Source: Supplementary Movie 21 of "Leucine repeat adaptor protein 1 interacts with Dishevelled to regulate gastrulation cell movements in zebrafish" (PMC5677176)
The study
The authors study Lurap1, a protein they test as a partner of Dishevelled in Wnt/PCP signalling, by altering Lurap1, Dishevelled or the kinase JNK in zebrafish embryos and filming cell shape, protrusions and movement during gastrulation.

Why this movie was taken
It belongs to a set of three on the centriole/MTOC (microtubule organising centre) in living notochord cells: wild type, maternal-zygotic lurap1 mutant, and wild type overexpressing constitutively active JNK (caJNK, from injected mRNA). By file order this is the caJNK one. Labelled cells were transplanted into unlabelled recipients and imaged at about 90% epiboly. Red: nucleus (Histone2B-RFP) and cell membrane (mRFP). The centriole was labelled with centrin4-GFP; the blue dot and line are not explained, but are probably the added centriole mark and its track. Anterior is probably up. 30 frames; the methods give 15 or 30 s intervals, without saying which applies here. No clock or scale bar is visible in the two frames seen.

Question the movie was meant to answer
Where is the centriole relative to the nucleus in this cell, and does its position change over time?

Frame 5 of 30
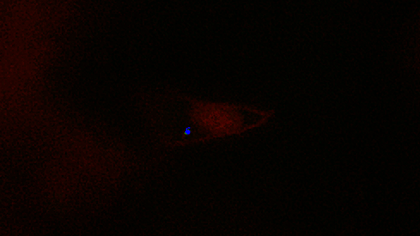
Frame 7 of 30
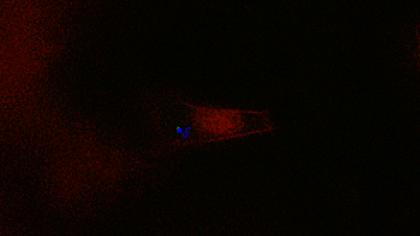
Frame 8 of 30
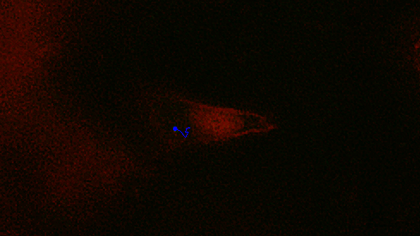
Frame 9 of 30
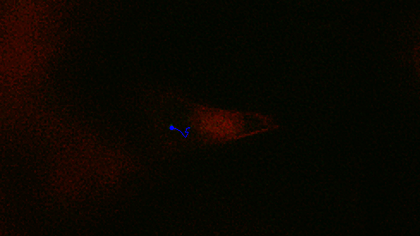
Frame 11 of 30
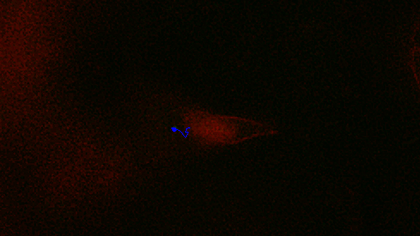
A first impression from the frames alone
The centriole advances first and the nucleus follows, in one stretch-and-catch-up cycle. Frames: between about frames 5 and 9 the centriole runs toward the broad end while the nucleus stays or shifts slightly tipward, so their separation becomes clearly larger. From about frame 10 the nucleus travels the same way by much of its own length and the gap shrinks again; by frames 26-30 the mark sits at the hazy nuclear edge. Established: in migrating neurons the centrosome advances first and the nucleus is then drawn toward it. Inference: a similar two-stroke nuclear movement may operate in an intercalating notochord cell, where the MTOC is usually scored only as a static polarity marker. One cycle in one cell cannot establish coupling, and late dimming blurs the nuclear edge.

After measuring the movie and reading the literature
Centriole leads, nucleus follows in one notochord cell
In one of three tracked embryonic fish cells, the one given an overactive signalling enzyme, the centriole moved away from the nucleus and the nucleus then travelled about its own length and closed the gap, but whether the centriole pulled it is untested.

What cannot be claimed comes first. This is one cycle in one caJNK cell, and 1 of 3 cells tracked; the direct test of coupling between centriole and nucleus was negative; and the decisive tests (3D tracking, more cells, blocking dynein or LINC) cannot be run on these files.

The movie shows a transplanted notochord cell with a narrow tip at right, a nucleus behind it and a broad end at left. The described sequence is there. Centriole and nuclear centre are 27 px apart in frame 1, 49 px in frame 9 and about 19 px in frames 26-30. In frames 5-9 the centriole runs 17 px toward the broad end while the nucleus barely moves; in frames 9-30 the nucleus travels 45 px the same way, about its own length, and the centriole only 13 px. Two corrections: separation already grows in frames 1-4, largely because the nucleus moves tipward, and the nucleus also slides about 16 px downward past the level of the mark. The mark follows a green spot, strongly through frame 16 and less surely later.

Common drift cannot change the distance between two parts of one cell. Focus does drift, but both sides of the nucleus shift and its apparent area is roughly constant, so a tilted nucleus is a poor sole cause, though possibly a partial one.

The mechanism is weak. The tip withdraws 29 px, so part of the nuclear travel is the whole cell body moving. Velocities show no short-lag coupling. Resampling the two movements independently gives as large a hump with p=0.036 and as large a lead with p=0.062, for a pattern chosen after seeing it. In the wild-type and MZlurap1 cells the centriole does not lead, although their nuclei moved less, so these are weak negatives.

The paper reports frequent changes of centriole position, including mediolateral ones, but I found no order of events or distance. Its figure obscures the order: Fig. 8o looks like frame 1 with the complete track placed end-first on that frame's centriole; Fig. 8m is drawn alike. Those tracks should not be read against the nucleus shown.

Centrosome-first nuclear movement is established in neurons; the nearest opened paper is PMC4522564 (also). I found no such trace for notochord cells, but could not read Sepich 2011. Verdict: a real sequence in one cell, a possible new case of a known kind, with the cause untested.

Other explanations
Probabilities overlap, since pushing and leading can coexist. 1) Rear contraction or general cell-body retraction moves the nucleus, centriole incidentally in front (about 30%). For: right tip retreats 29 px after frame 9. Against: nucleus moves further than the tip; the earlier centriole run is unexplained. 2) Independent centriole wandering plus a separate nuclear shift (about 30%). For: separation also varies in the other cells (smoothed 14-22 px wild type, 19-30 MZlurap1), borderline p values, no short-lag peak. Against: the caJNK excursion, 24 px, is two to three times larger. 3) Focal drift or a tilted nucleus as main cause (about 15%). For: broad end blurs by frame 10, cell dims late, other movies lose focus. Against: apparent nuclear area stays 840-1290 px at the lowest threshold, both nuclear sides shift in the kymograph, and the shift equals a full nuclear length. 4) Field drift: lower-left neighbour +1 to +6 px, upper-left to -16 px; it could inflate absolute nuclear travel but cannot change separation. After subtracting -16 px the centriole is about still and the nucleus still moves about 29 px. 5) Marking error: unlikely in 1-16 where GFP is strong.

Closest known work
Nearest opened: PMC4522564. In cortical interneurons on cortical cells the centrosome migrates first, then the nucleus translocates toward it; distance varies 0-20 um. Same order and similar distances; differs in cell type, culture and repeated cycles. PMC2766073 (opened): zebrafish cerebellar granule neurons, centrosome in front of the nucleus; same animal, but neurons. PMC7362644 (search abstract only): nucleus follows centrosome in migrating neurons, dynein/BICD2. PMC9179490 (abstract only): Dictyostelium centrosome mostly rearward, so leading is not universal. PMC5882663 (opened) and PMC2223072 (opened): gastrula polarity papers, no match for MTOC or centrosome. Sepich 2011, the MTOC study cited in the peer review, was not found and not read; it may hold live traces. Left as new: one cycle of this order in one caJNK notochord cell.

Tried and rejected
Velocity lag correlation as support: no positive short-lag peak. Block bootstrap of independent motion: borderline, 0.036 and 0.062. Field drift as the cause of the changing separation: rejected. Spurious hand mark: rejected for frames 1-16. Same tracking on Movies 19 and 20: smaller excursions and no centriole lead. The automatic tip reading is noisy in frames 26-27; the first tip estimate failed in dim frames and was replaced. Not run, needing other data: 3D tracking, more caJNK cells, dynein/LINC block.

